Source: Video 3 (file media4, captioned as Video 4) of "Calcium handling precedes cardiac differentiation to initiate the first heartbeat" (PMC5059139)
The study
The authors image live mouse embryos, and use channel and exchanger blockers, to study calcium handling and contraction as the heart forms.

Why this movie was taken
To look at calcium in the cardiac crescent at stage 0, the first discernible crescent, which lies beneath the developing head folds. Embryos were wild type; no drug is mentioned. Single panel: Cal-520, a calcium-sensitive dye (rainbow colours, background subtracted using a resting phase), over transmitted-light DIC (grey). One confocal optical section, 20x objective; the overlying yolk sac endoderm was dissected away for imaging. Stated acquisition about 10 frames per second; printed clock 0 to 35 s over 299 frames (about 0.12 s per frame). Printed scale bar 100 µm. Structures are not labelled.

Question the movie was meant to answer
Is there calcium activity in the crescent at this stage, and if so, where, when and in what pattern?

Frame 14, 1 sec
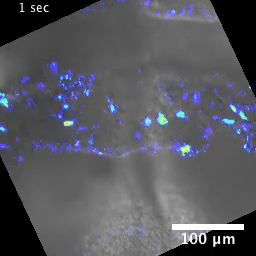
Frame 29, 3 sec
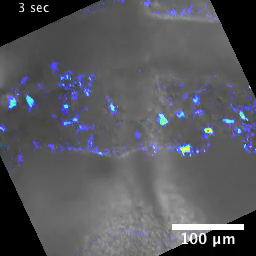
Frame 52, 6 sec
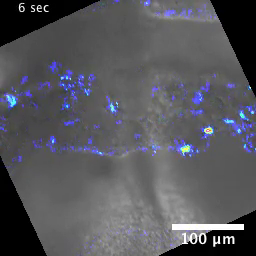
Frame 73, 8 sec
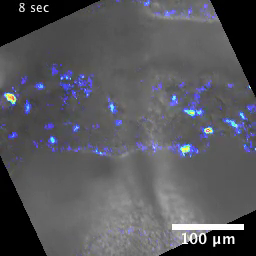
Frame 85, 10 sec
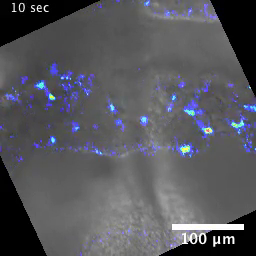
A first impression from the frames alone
The same lateral pair seems to be active together about three times, with the order reversed on the last occasion. Seen: a compact outer patch and an elongated medial one are active close together near 3 s, near 8-9 s and near 22-23 s, with similar shapes and positions. The earlier notes put the outer site first at about 3 and 8 s, but at 22 s the elongated cell lights first and the outer one about a second later. The notes treated these as separate episodes. Inference: repeated co-activity in either order would fit weak, bidirectional coupling with no fixed pacemaker. Two independent oscillators could also overlap. If real, this would be an early form of coupling before any wave exists. That the cells are the same is inferred from position only.

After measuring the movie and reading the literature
"Repeating cell pair" is not one pair throughout
Two spots at the edge of the forming mouse heart light up close together three times, but in at least one of the three a different neighbouring cell is lit, so the movie does not show one pair of cells firing together three times and swapping the lead.

The tests that would settle this (cell borders, longer recording, gap-junction block) cannot be run on these files. What can be tested goes against the claim as stated.

Before the mouse heart beats, single cells of the crescent raise calcium slowly and at different times. The first reader proposed that one lateral pair was active together three times, with the leader changing, as early two-way coupling.

The timing is right in 3 of 3 episodes: outer then inner at 2.12/2.74 s and 7.89/8.28 s, inner then outer at 21.29/22.36 s (frames). There are no duplicate frames and drift is negligible.

The identity fails in at least 1 of 3. The inner cell matches in episodes 1 and 3 (Jaccard 0.70, 1.4 µm apart). In episode 2 a dimmer cell 11-12 µm away lights instead, with almost no overlap. The outer footprints lie 7.6-8.4 µm apart with Jaccard 0.17-0.33, against 0.84-0.90 within one event. However, half of O1's pixels light again in episodes 2 and 3, and O3 is covered by O1 plus an earlier neighbouring site. So the outer cell is unresolved: a single pair in episodes 1 and 3, with the order reversed, is still possible. A single pair in all three is not.

Is there local coordination? The boxes beat shifted traces (p<0.004), as do several single-footprint pairs, and 4 of 4 inner events fall near an outer onset (p 0.02, post hoc). But 22% of all tile pairs at this distance, and 12% of distant ones, pass the same shift test, so passing it means little. The excess of near over far pairs does speak for weak clustering, as do uncorrected onset results at 35-60 µm (p 0.042 field-wide). Against it, event-onset permutation finds no excess at 8-35 µm in this wing or field-wide. A propagating movie gives tile correlation 0.94, so strong coupling would have been seen; weak coupling would not be excluded.

The paper describes these events as asynchronous and single-cell and shows this embryo in Fig 2C. Fig 2D' plots a better pair. I measured lags of 4.4, 4.4 and 1.4 s, the same cell first in 3 of 3, with a weaker third event. That gives no support for leader switching.

Conclusion: largely independent firing in a crowded patch (about 75%). Coupling is untested and weak clustering is open. Searches found no precedent for leader switching, but no effect is established here to need one.

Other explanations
1. The claim as stated, same two cells in 3 of 3 episodes, coupled both ways: about 1%. Episode 2's inner cell is different.
2. Narrower: the same pair in 2 of 3 (episodes 1 and 3) with order reversed: about 10% that these are coupled. Inner identity holds; outer is unresolved (Jaccard 0.29, 52% of O1 lit in episode 3). Two coincidences could not separate coupling from chance even if the cells match.
3. Weak local clustering, with different cells of a patch recruited each time: about 13%. For: near-over-far excess. Against: onset permutation null at 8-35 µm. Cells spanning neighbouring tiles could also produce the excess.
4. Drift or display artefact: about 1%. DIC shift <=0.25 px. Local z-movement cannot be excluded in one optical section; local DIC patch correlation falls from 1.00 to about 0.8.
The decisive tests (membrane marker, longer recording, gap-junction block, stimulating one cell) cannot be run on these files.

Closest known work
PMC5059139 (source, opened): nearest. Same data; reports asynchronous single-cell oscillations and plots one adjacent pair with changing lag in Fig 2D'. It gives no pairwise statistics; what I add is only a footprint and permutation check, which does not support the pair. PMC5731822 (opened by keyword): live mouse heart tube imaging, cites the source for calcium, no pairwise calcium timing in the passages. PMC9780451 (opened by keyword, no embryo passage): heartbeat without a single pacemaker cell in adult sinoatrial node, conceptual only. PMC4285868: opening only, not opened. Seven title/abstract searches found no paper on leader switching at stage 0. Left as new: nothing established.

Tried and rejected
My earlier statement that the outer cell is different in all three episodes: too strong, withdrawn after a check. The O1 exclusive-pixel evidence is dropped for episode 3, because those pixels exclude O3's mask by construction, and O3 had 0 exclusive pixels. The argument that the pair's intervals exceed the paper's <3 per min is dropped, because the matched inner cell itself repeats after 18.5 s. The circular-shift p value is rejected as uncalibrated. First box coordinates were misplaced. Colour was decoded to an ordinal level, not F/F0.

